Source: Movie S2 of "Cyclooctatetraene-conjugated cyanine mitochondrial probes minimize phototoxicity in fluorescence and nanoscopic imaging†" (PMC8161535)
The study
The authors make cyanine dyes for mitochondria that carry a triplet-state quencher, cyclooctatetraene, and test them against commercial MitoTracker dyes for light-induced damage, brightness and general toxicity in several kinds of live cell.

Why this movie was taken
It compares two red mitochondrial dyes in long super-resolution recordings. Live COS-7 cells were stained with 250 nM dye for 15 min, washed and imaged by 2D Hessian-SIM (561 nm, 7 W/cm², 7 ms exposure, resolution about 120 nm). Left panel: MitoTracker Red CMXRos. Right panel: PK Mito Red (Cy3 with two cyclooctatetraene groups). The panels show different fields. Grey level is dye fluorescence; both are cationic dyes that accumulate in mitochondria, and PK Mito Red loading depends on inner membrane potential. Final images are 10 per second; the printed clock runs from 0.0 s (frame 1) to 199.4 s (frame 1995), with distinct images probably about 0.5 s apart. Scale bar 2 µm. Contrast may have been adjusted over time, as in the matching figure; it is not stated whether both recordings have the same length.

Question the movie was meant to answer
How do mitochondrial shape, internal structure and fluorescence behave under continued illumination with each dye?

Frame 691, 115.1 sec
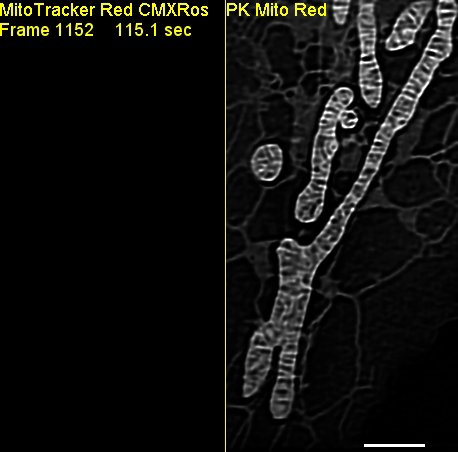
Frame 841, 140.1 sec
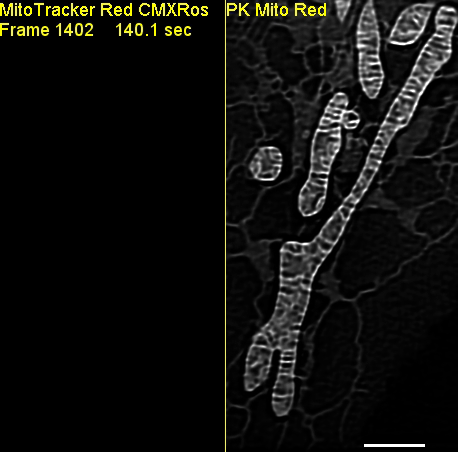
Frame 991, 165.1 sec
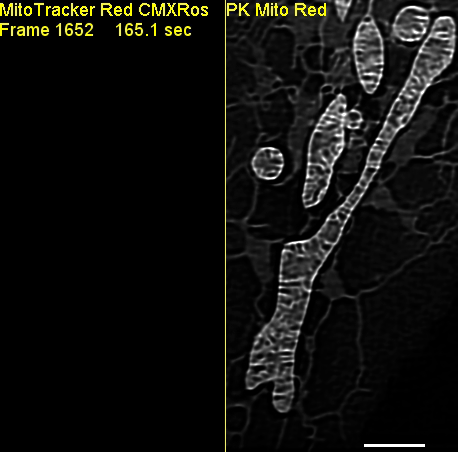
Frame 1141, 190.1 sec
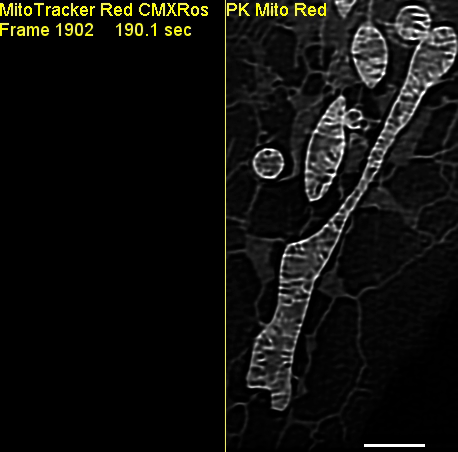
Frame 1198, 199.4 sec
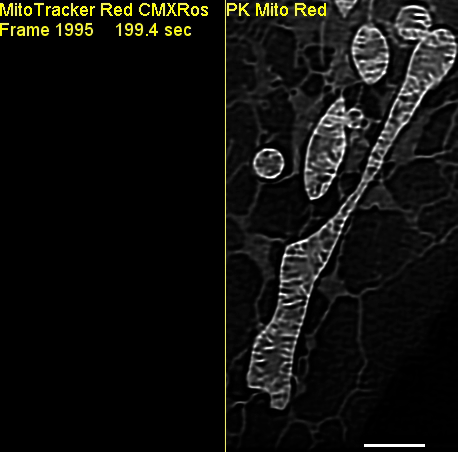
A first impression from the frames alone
Two parallel branches of one mitochondrion zip into a single wide tube, in jumps rather than smoothly. Seen: the cleft retreats about 0.4 µm near 44-56 s, hardly moves for about 100 s, jumps about 0.7 µm at roughly 157-160 s, then creeps about 0.3 µm more. The separating walls disappear and do not return, and rungs appear at both outer walls with a grainy centre. Known: one wide tube needs less membrane than two thin ones of the same total volume, so tension could drive a Y-junction along its arms. Inference: the branches merge by sliding an existing junction, with no new fusion at a separate site, and the pauses mark something that holds the junction (ER contact, crista-rich wall or cytoskeleton). The larger jump comes when several neighbouring mitochondria are rounding, which fits a rise in tension. A small notch at the end stays open, so something may still pin the tips.

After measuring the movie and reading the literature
Two branches of one mitochondrion merge in steps
In one forked mitochondrion under continued illumination, the slot between its two lower arms filled in from the fork outwards in stops and starts until the arms were one wide tube, while a second fork on the same mitochondrion filled in without such jumps.

What cannot be settled comes first. This is one mitochondrion in one two-dimensional, single-dye recording, with no unilluminated control, so cause and membrane topology remain untested.

Seen: the cleft between two lower arms retreats in bursts until the arms are one wide tube. The first reader's timetable needs changing. There is an unlisted step of about 0.55 µm near 14 s, an advance of about 0.45 µm at 43-62 s, a pause of about one minute, a creep of 0.36 µm from 125 to 151 s, then a snap of 0.26 µm within 0.33 s at 156.7 s. The snap is the only step of its size between 44 and 174 s, and decays with a time constant of 5.9 s.

Artefact is unlikely: three thresholds agree, drift is small and Fig. 4A shows the same start and end. Overlap in depth is less likely than merging: projected area holds across the snap and the joined zone is not brighter. The outline shortens, but noisily, and it was shortening beforehand.

At the snap the gap ahead stays 0.2-0.3 µm wide until the front arrives, favouring movement of an existing junction. At 14 s a narrow slit instead shuts below a retained dark spot, so side fusion or close apposition remains possible. The reader's 'no separate fusion site' thus fits one of two fast steps.

The stop-go behaviour is not general. A second fork on the same mitochondrion filled in by about 1.1 µm, decelerating, without a late snap. A CMXRos loop closed in two stages, an imperfect parallel.

One neighbour rounded from about 115 s, its axis ratio falling from 5.3 to 2.7 at nearly constant area. This coincides with, and slightly precedes, the late advance, but shows no lasting step at 157 s. Because projected areas stay constant or fall, I can claim rounding, not swelling. Tension is a reasonable drive but unmeasured; a local pin is inferred, and none was seen.

The paper shows the merged shape without comment in the passages read. The nearest opened work, PMC5762872, describes uncoupled tubes shortening into globes without fusion or fission. What remains is a detailed time course of one fork moving along its arms: a new case of known light- or stress-related rounding. Three-dimensional imaging with a matrix marker and an outer-membrane label, over many forks, is needed.

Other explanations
1. Two tubes overlapping in depth. For: 2D image, one dye. Against: no loss of projected area at the step, merged zone not brighter, one wall crosses both arms and the cleft does not reopen. Contrast scaling weakens the brightness test. 0.12.
2. Lateral fusion ahead of the apex. For the 14 s step: slit closes below a dark spot; 0.35. Against at 157 s: open gap until the front passes; but a small dark chamber sits behind the new wall at frames 945-949 (grey 10-20, outside 0) and only every second file frame was decoded; 0.12.
3. Close apposition below about 120 nm, or a rearrangement of inner boundaries only. The dye cannot tell; 0.15.
4. Display, drift or splice artefact. Thresholds agree, drift is small, Fig. 4A #2000 shows the same end shape; below 0.03.
5. Ordinary remodelling not caused by light. For: both forks were already filling in the first 15 s. Against: the late steps coincide with rounding of one neighbour. No unilluminated control; 0.2.

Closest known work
Nearest opened: PMC5762872 (passages): after uncoupling, tubes shorten into globes without fusion or fission, bent ones shrinking into ring shapes. Same: shape collapse without fission or fusion. Differs: chemical uncoupler, isolated mitochondria chosen, no fork-front track in the passages read. Left as new: a time course of one junction moving along its arms.
PMC10691360 (opened, passages): photo-oxidation, shortening, swelling and joining of inner structures under Fast-SIM; no branch merging in the passages read.
PMC12211560 (opened, passages): crista loss and tube-to-sphere change under photodamage; unbranched mitochondria chosen.
PMC7382495 (opened, passages): STED of mitochondrial fusion, width 0.3 to 0.8 µm at the fusion point; not a moving junction in the passages read.
Not opened, search listing only: PMC11494354 (ER as tension-driven network with mobile junctions), PMC3486901 (tip-to-tip and tip-to-side fusion model).

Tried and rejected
Holding tubule at the apex: none seen; tubules lie lower by the left tip and beside the right arm. Common step in a neighbour at 157 s: none lasting. First neighbour boxes clipped the top of that mitochondrion, and a tracked version picked up background network; both replaced by a check, which still has one-frame segmentation errors near 126-137 s. First upper-fork measure followed the wrong edge; replaced by a check, whose first value (304 at 0 s) is a leak and which ends at about 135 s once the notch leaves the window. First gap-width test mixed in crista spaces; replaced in a check. Early perimeters in a check and apex values after 174 s are segmentation failures and not used.

